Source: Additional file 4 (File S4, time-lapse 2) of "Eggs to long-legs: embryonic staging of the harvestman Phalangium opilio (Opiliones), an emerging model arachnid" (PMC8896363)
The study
The authors build a staging system for embryos of the daddy-long-legs Phalangium opilio, from egg laying to hatching and beyond, using live time-lapse imaging, fixed and stained embryos, and confocal microscopy.

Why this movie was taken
To follow whole living embryos continuously from 3 days after egg laying. They are untreated embryos of one clutch, from wild-collected adults, with the chorion removed by bleach, glued to a dish under halocarbon oil at 20–22 °C. Colour stereomicroscope images, with no fluorescent marker. Three embryos side by side, cropped from the same view: left, dorsal view, head to the right; centre, dorsal view, head down; right, lateral-ventral view, head down. One picture every 15 min; the printed clock runs from 0 to 169.5 h of filming. No scale bar; eggs are about 550 µm across. A yellow arrowhead added by the authors in the left panel marks a spot of cells.

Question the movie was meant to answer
How does the outward appearance of the embryo change over this period, and does any group of cells change position?

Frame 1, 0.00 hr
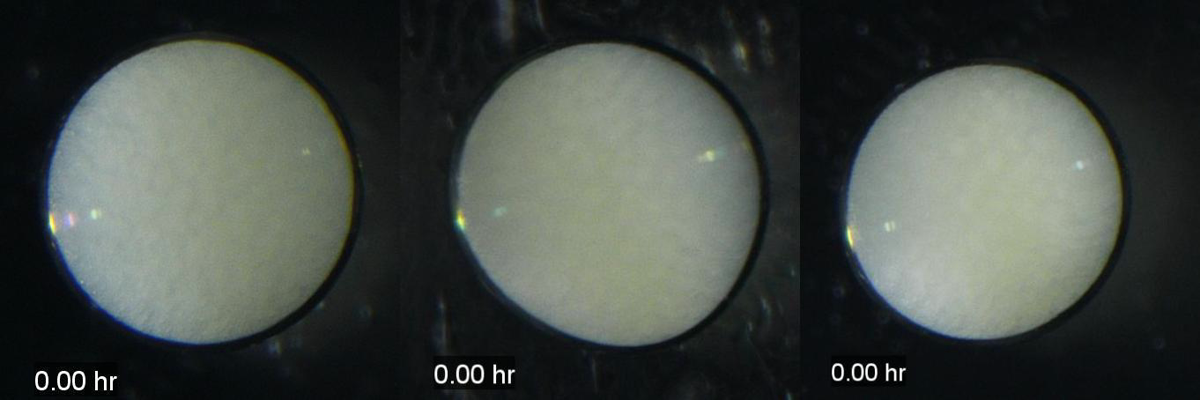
Each egg is a large, yolk-filled cell mass developing inside its vitelline membrane, now exposed because the chorion has been bleached away. In arachnids generally, cleavage products come to populate the egg surface as a blastoderm. Cells then gather on one side, some move inward to form the inner germ layers, and the resulting germ band elongates, segments and grows limbs while living off the yolk. In spiders, a migrating cell cluster, the cumulus, signals to break the radial symmetry of the germ disc and set the dorsal side. Whether a harvestman has anything comparable is less clear, so a spot of cells that moves is worth tracking. With no marker, contrast comes only from light scattered by pale cells and opaque yolk, so the film can reveal cell gatherings and tissue shape, but not cell identity.

At the start, three days after laying, none of the embryos shows a body axis. All three are round and almost uniformly pale, with a fine surface grain but no condensed disc, germ band, furrow or limb bud. This fits an early stage, probably around blastoderm formation, though single cells cannot be resolved. The dorsal and head directions must therefore have been assigned from later anatomy. No distinct cell spot is visible yet.

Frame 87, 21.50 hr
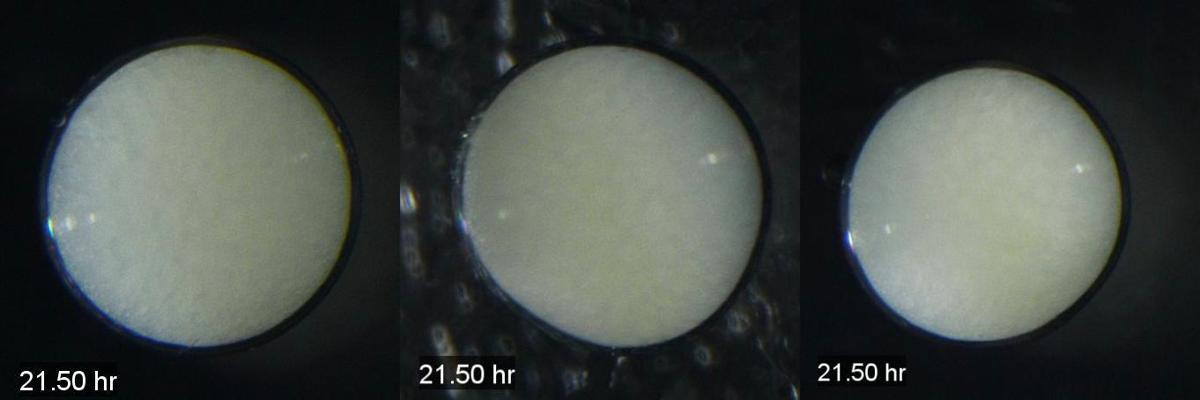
Over nearly a day, to roughly day four after laying, all three embryos stay in the same unpatterned state: round and pale, with no condensed disc, furrow or travelling cell spot. Their diameters fall only slightly and evenly, by about 1%, which suggests slow water loss. The near-constant size is expected of an embryo living on its own yolk, because early divisions partition existing material instead of adding to it.

This does not mean the embryos are idle. Cells are probably still dividing and spreading as a thin surface layer, and regional differences in gene activity could already be arising. Neither would show here until enough cells crowd together or move inward to alter how the surface scatters light. What pattern there is, a very faint mosaic of pale patches, barely changes through the day, so no region is yet being set apart. All three also lack any sign of collapse or darkening, so a slow, quiet phase is likelier than death, though only later development can confirm it.

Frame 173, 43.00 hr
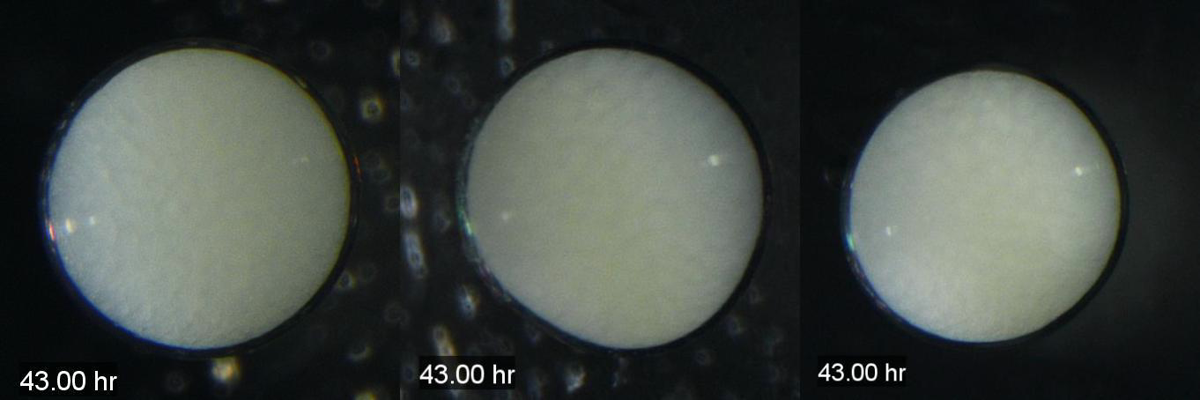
By almost five days after laying, the centre embryo starts to become uneven at the end away from its future head, the first hint of regional difference. From about 35-40 h faint, low pale bumps gather there, while its future head end stays smooth. In the left embryo the surface pattern is also shifting, but without clear relief. The right embryo keeps almost the same faint mosaic of pale patches it has had since the first day, so its mottling is not a new event.

The bumps probably reflect yolk being repartitioned beneath a thin cell layer, or surface cells becoming unevenly spaced, since pale cells and opaque yolk scatter light differently. They are close to the limit of what this contrast can show and have no sharp border, so they cannot be called a germ disc or a cell spot.

All three embryos keep their outline and have lost only about 1-2% in diameter since filming began, so rearrangement is happening within a nearly fixed volume. If cells are gathering toward one side, a lasting, bounded pale region should follow; if only yolk is being parcelled, the bumps should sharpen into relief.

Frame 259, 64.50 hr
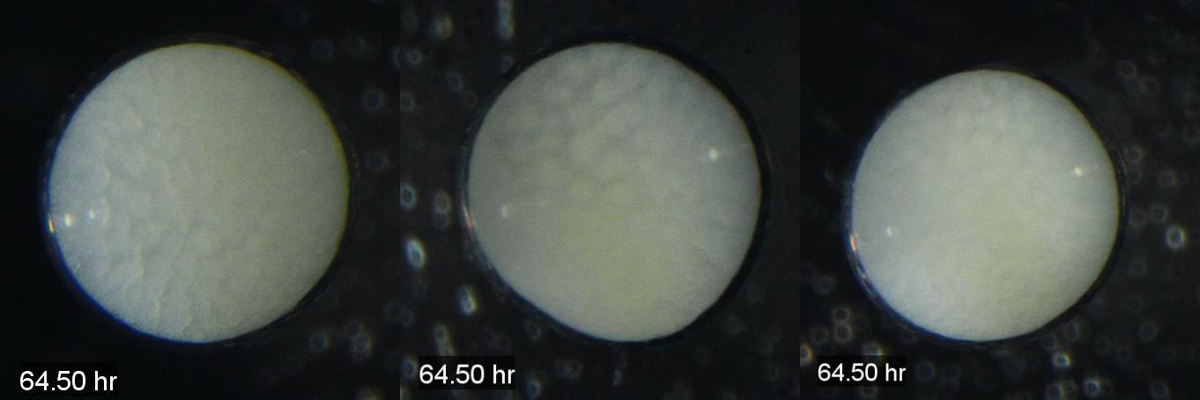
The embryos now show their first clear regional difference: the surface away from the future head becomes cobbled, while much of the rest stays smooth. The centre embryo's posterior bumps, already faint at 43 h, sharpen first; the left embryo's posterior half follows from about 47-50 h, and both become scalloped domes by 64.5 h. The right embryo shows this only faintly. The bumps therefore resolve into relief, not into the bounded pale patch a gathering germ disc might give.

The domes lie roughly 60-70 µm apart (taking the egg as 550 µm), too broad for a typical late blastoderm cell. They are probably yolk masses or yolk-filled cells bulging under a thinning cell layer. Surface cells drawing away toward a forming germ disc could expose them, but repartitioning of the yolk alone could do the same. Side lighting exaggerates the relief on the left, yet the matching location in the centre embryo argues for real polarity. No disc edge or travelling cell spot is visible.

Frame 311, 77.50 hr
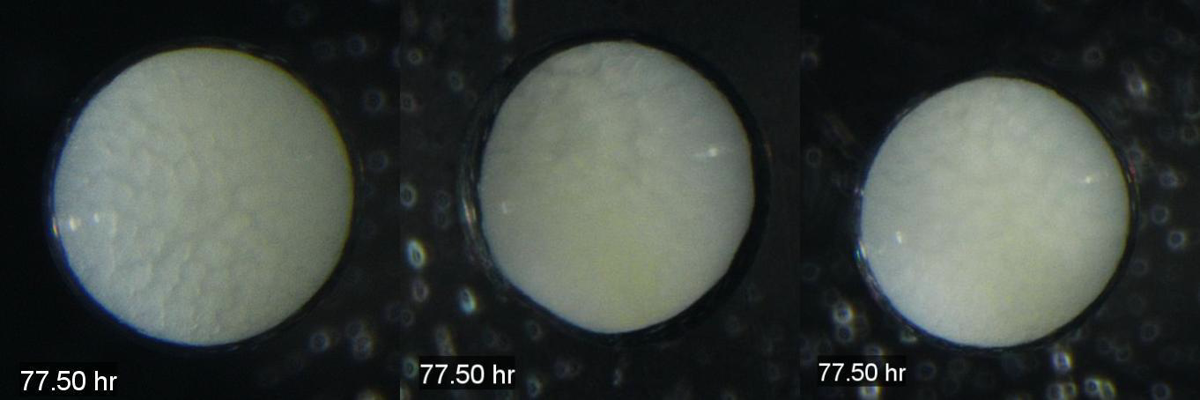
The centre embryo now draws in from its vitelline membrane, while the left embryo's cobbled region spreads toward the head. Between about 70.5 and 73 h the centre embryo loses roughly 3% of its mean diameter, nearly 9% in volume if the change is even. By 77.5 h it has narrowed across its width by roughly 7% but shortened much less along the head-tail axis. A dark gap opens around it as its anterior flanks flatten. The membrane stays in place, so the cell mass itself is pulling in, probably by surface cells contracting or packing together and displacing fluid into the perivitelline space. Its posterior domes lose relief over the same two hours, as a tauter surface would predict. Since its siblings barely change diameter, a disturbance of the whole dish is unlikely, but a leak or a slight turn of this embryo could contribute.

In the left embryo, domes now reach past the midline and have crisper borders, while the anterior surface stays mostly smooth. This suggests that the yolk reorganisation advances from behind, or that covering cells continue to thin there. The right embryo is still only faintly mottled. No germ disc edge or travelling cell spot can be seen.

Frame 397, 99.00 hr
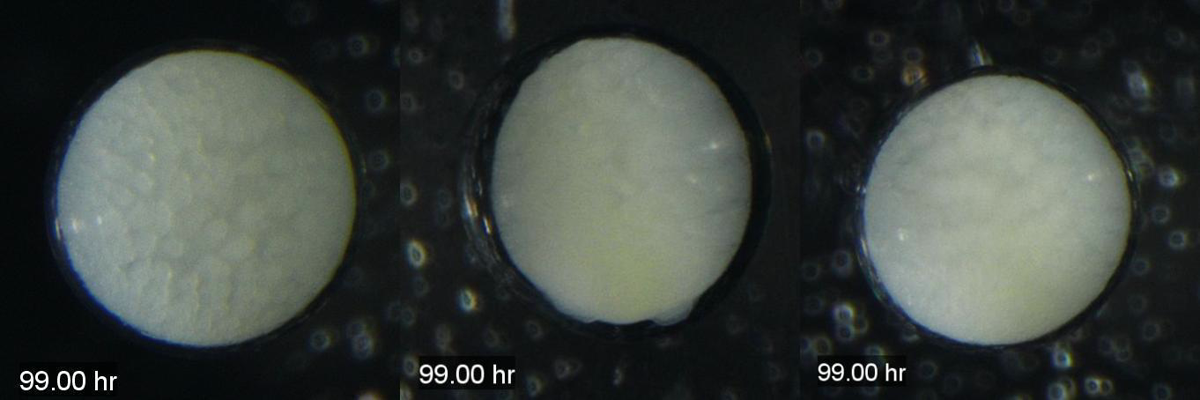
The centre embryo now builds visible tissue at its future head end, the first sign in this film of a structured embryo rather than a yolk-filled ball. A shallow indentation forms on one anterior flank at about 81-85 h, and notches then appear nearer the head pole. By 99 h they separate low, translucent lobes from the opaque yolk, larger on one side. Yolk-poor cells scatter less light, so the lobes are probably thickened embryonic tissue seen in profile, perhaps the front rim of a germ band on the hidden ventral side. Whether they are head lobes or early limb buds cannot be told.

The same embryo draws in abruptly a second time: between 94 and 95 h its mean diameter falls by nearly 2%, roughly 5% in volume if even, and its remaining relief flattens. Over the whole interval it narrows by about 5%. Its siblings show no such step, so the cause is probably within this embryo: surface cells tightening and expelling fluid, or a brief leak through a stretched surface.

In the left embryo, rounded yolk domes extend farther toward the head, continuing the earlier spread. The right embryo shows only faint, uneven ridging. No distinct cell spot is visible.

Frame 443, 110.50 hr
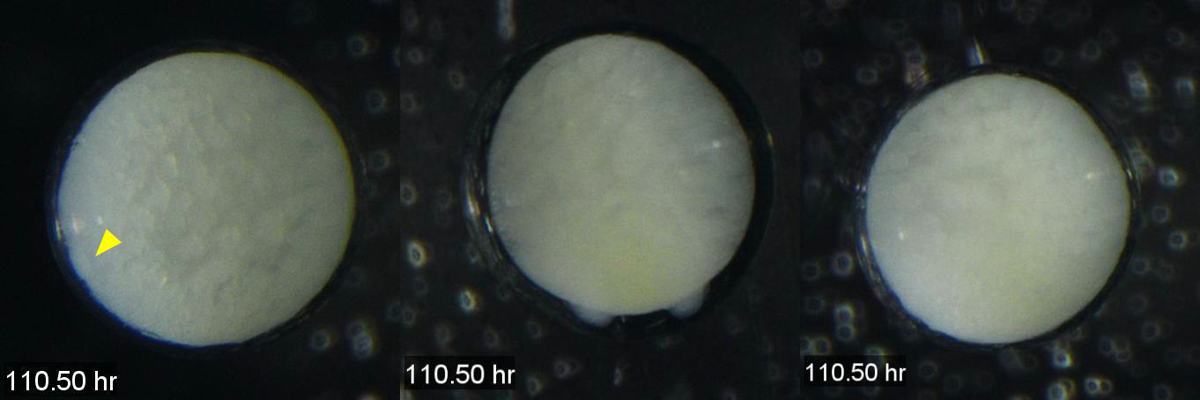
The centre embryo now turns its rough anterior rim into a clear pair of outgrowths, so bilateral body structure is emerging. Between 99 and 110.5 h, the smaller lobe catches up, and both become rounded, translucent projections flanking a recessed head pole. Local cell division and tissue bending probably drive this. Paired limb buds or the edges of the head lobes would both fit. Its body also widens by about 3% while shortening by about 2% from head to tail, so its mean size hardly changes and it is changing shape, not steadily compacting; a slight turn may contribute.

In the left embryo, the authors' arrowhead, present from about 100.5 h, marks a cell spot near the posterior margin. I can barely distinguish the spot itself, at best a small, darker, grainy patch at the tip, and the marker stays within about 10 µm, so no migration is shown yet. If the siblings are synchronous, an already visible axis argues against a spider-cumulus-like role in first setting it. Along the posterior margin the yolk domes soften into a smooth rim before 110.5 h, perhaps because cells are covering them. The right embryo's ridging also fades slightly.

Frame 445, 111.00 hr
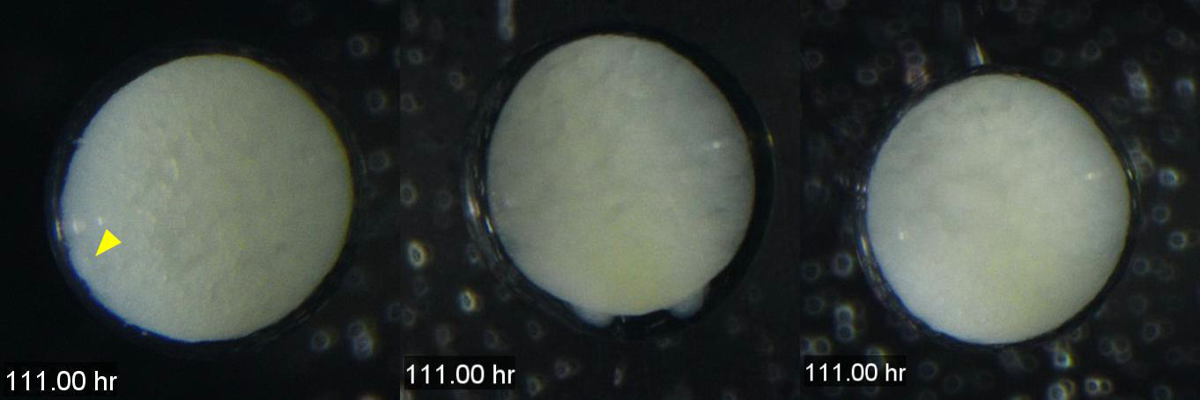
The left embryo now draws in abruptly from its vitelline membrane. Within half an hour its mean diameter falls by about 2%, roughly 6% in volume if the change is even. The fall is not even in this view: the embryo narrows most along an oblique line, so dark gaps open along an anterior flank on one side and the posterior flank on the other, while the head pole moves less. The membrane stays in place and its siblings hold their size. Fluid has probably moved from the embryo into the perivitelline space, perhaps squeezed out by surface cells tightening. The yolk domes lose about a fifth of their relief at the same moment, across the whole dorsal face, which fits a tauter surface better than cells spreading slowly over them. A sudden leak or osmotic loss remains possible.

The centre embryo drew in similarly at about 71-73 h and 94-95 h, also losing relief each time, and the repeats make a turn or one-off damage less likely there. If this is the same step, the siblings are far from synchronous, which weakens my earlier argument against a cumulus-like role. Neither the marked region nor the centre embryo's outgrowths visibly move.

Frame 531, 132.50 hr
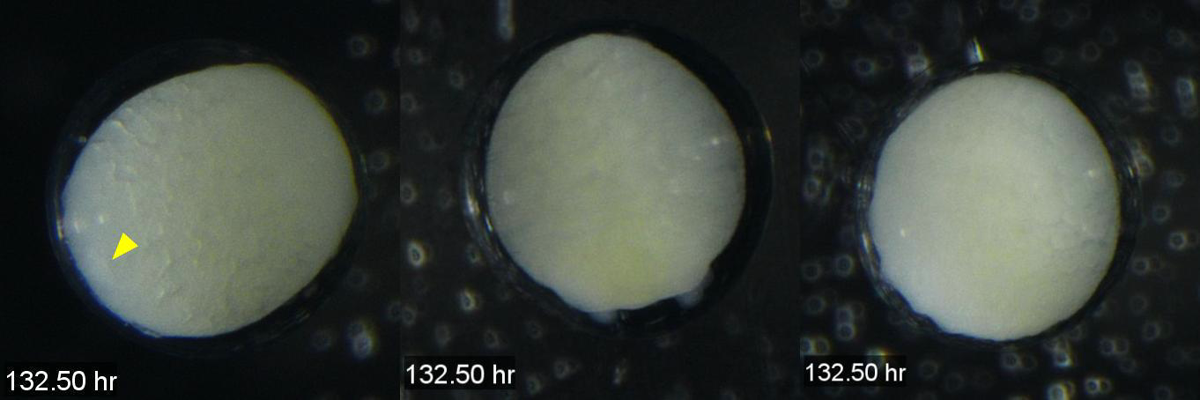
The left embryo reshapes its dorsal surface in pulses while the marked cell spot probably moves. After drawing in, it slowly refills by about 1% in diameter until 122 h, and its domes sharpen again. It then shrinks abruptly twice more, by about 1.5% at 122-123 h and 1% at 127-128.5 h, and the domes flatten, most of all behind the head. Repeated emptying and refilling suggests a surface that tightens and gives way in cycles, or leaks and reseals. The round body becomes pear-shaped as its flanks flatten.

The authors' arrowhead advances steadily onto the dorsal face, by roughly 30 µm in 21.5 h, while the nearby margin draws in by only about 8 µm. The spot remains hard to see, but a pale patch widens between the marker and the margin. This favours cell movement or tissue spreading over simple carriage; a cumulus-like role remains a guess.

The right embryo narrows by about 6%, mostly in small steps between 115 and 125 h. Its anterior-side margin becomes scalloped, probably where embryonic tissue thickens, and furrows appear in the yolk on its opposite flank from about 127 h. All three siblings have now drawn in, favouring a normal step over chance damage. The centre embryo's paired outgrowths broaden, and one partly merges into its outline, suggesting continued tissue bending or a slight turn.

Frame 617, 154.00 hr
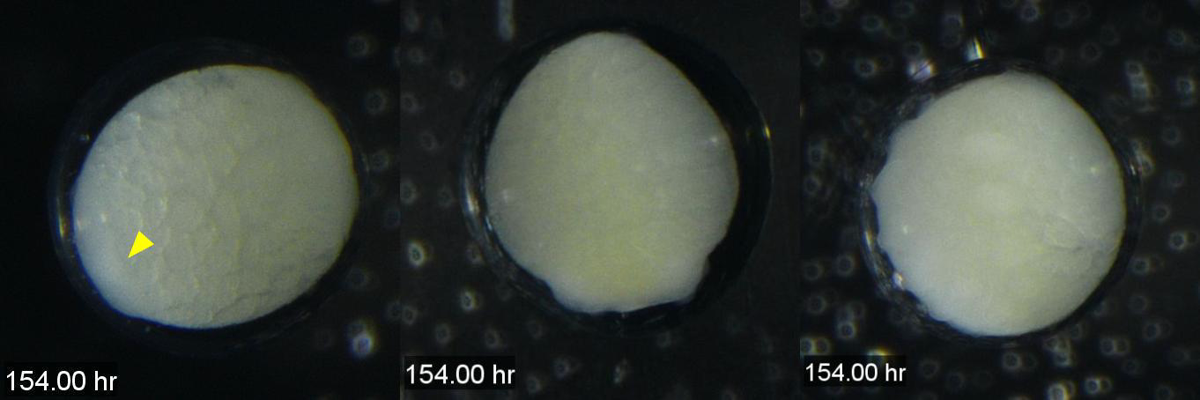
The embryos are building serial structure along the germ band while the yolk-filled dorsal side keeps shrinking. In the right embryo, a row of pale, rounded patches emerges along the body: the posterior ones are discernible at about 138-144 h, and four are visible by 150-154 h, each smaller toward the head. At the same time its scalloped flank sharpens into a row of small bumps. The patches are probably limb buds of one side seen face on, and the bumps those of the other side or segments in profile, all thickening as their cells divide. In the companion film of this study, similar pale ovals lengthen into limbs. Yolk furrows deepen on the opposite flank. In the centre embryo, the recessed head pole fills into a broad, rounded front with a notch on each side. This favours head lobes as its main part, though limb buds may form the shoulders, and the posterior end tapers.

The left embryo shortens by about 4% and its domes spread headward again, although it draws in abruptly once more at 149-150 h. The arrowhead advances steadily by another 30 µm, at the headward edge of a widening pale patch, while the posterior margin draws in by only about 12 µm. Carriage with the contracting surface can thus explain under half of the shift. Posterior germ-band tissue or germ cells are possible identities, but both are guesses.

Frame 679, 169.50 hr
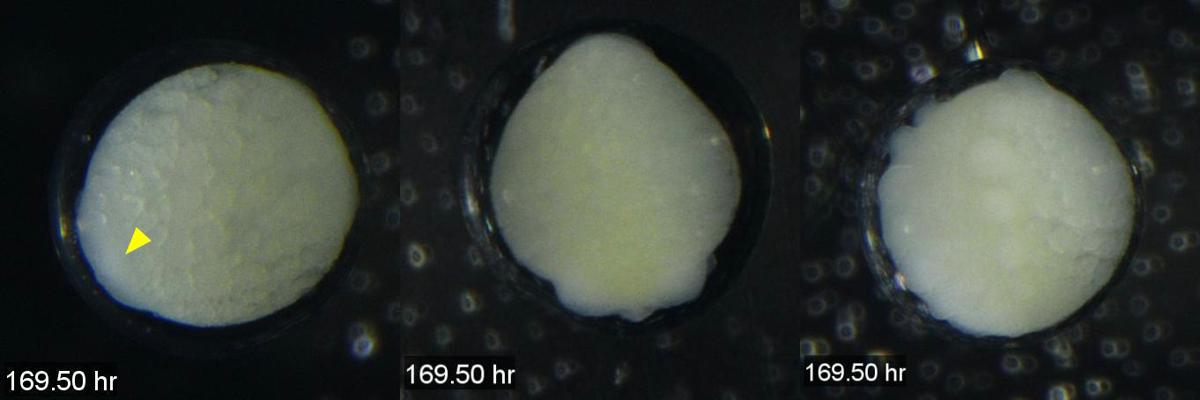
The embryos now shape both ends of the body as limb or segment rudiments stand out. In the right embryo, the row of four pale ovals gains contrast, and the flank bumps become more separate, as expected if both are limb buds growing outward. A blunt knob also rises at its posterior pole, mainly after about 162 h. It is probably posterior germ-band tissue thickening by cell division, though a limb bud in profile is possible. The centre embryo's broad head front divides into pale lobes around a small median projection, so head lobes with limb buds at the shoulders remain likely.

In the left embryo, pale tissue bulges at the posterior flank beside the marked region, and a shallow notch sets it off from the yolk. The embryo refills until about 160 h, then draws in again by nearly 2% in diameter by 163 h. The arrowhead stops advancing and slips back by about 8 µm, partly toward the posterior, while the nearby margin moves in the opposite direction by about the same amount. This mismatch again speaks against simple carriage, but the spot is too diffuse to prove migration. Its late position beside forming posterior tissue makes an axis-setting role unlikely, and germ cells or posterior germ-band cells remain guesses.

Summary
Each embryo develops on its own yolk: a thin cell layer covers it, gathers into a germ band and shapes the body without growth in total volume. From 0 to about 35 h (days 3 to 4.5 after laying), no axis was visible and diameters fell by only 1-2%. Domes, probably yolk masses or yolk-filled cells, then appeared away from the future head, in the centre embryo from about 35-40 h and in the left from 47-50 h; in the left one they spread headward by 99 h. Each embryo then drew in from its vitelline membrane in sudden steps, the centre first at 70.5-73 h, the left at 111 h and the right from 115 h, probably by losing fluid into the perivitelline space. Paired translucent lobes arose at the centre embryo's head end by 99-110.5 h and had become a lobed head front by 169.5 h. The right embryo's flank scalloped by 132.5 h; serial bumps and a row of four pale ovals, probably limb buds, followed by 154 h, then a posterior knob. Cell division and germ-layer formation were not directly visible.

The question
The movie answers the question partly. Outward change is clear: featureless balls (0 h) gain domed yolk (64.5 h), head-end lobes (99 h), a retracted, reshaped body (132.5 h) and limb or segment rudiments (154-169.5 h). Cell movement is less certain. The authors' arrowhead, present from about 100.5 h, shifts roughly 65 µm onto the left embryo's dorsal surface by 154 h, then slips back slightly. The nearby margin draws in by only about 20 µm, so carriage explains about a third of the shift. A position change is therefore probable, but the spot beneath is diffuse and active migration is unproven. The film cannot identify these cells; their late timing argues against a role in first setting the axis.

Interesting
1. The embryos shrink in steps and partly refill. The left loses roughly 6% of its volume in half an hour at 111 h, refills until 122 h, then drops again at 122-123, 127-128.5, 149-150 and 160-163 h; the centre steps at 70.5-73 and 94-95 h. The major steps differ in time between siblings, so a shared disturbance is unlikely. Surface cells may tighten and expel fluid, or a stretched surface may leak and reseal. I am confident of the steps, less of the cause, since dechorionation or oil may contribute. Compare embryos with intact chorions, and perturb myosin or osmolarity.

2. Yolk-dome relief falls with the large draw-ins of the left and centre embryos and, in the left, sharpens again during refilling from 112 to 122 h. Dome relief may thus report surface tension or internal pressure as well as yolk repartitioning. Confidence is moderate, because side lighting exaggerates relief. Live membrane and nuclear labels could separate these explanations.

3. The centre embryo forms head-end lobes by 99 h, one side first, whereas the left, also in dorsal view, shows none even at 169.5 h. Clutch-mates may differ in pace, and paired lobes may start unevenly. Confidence is low because tilt could hide lobes. Rotate many siblings during imaging, and stain for head and limb genes.

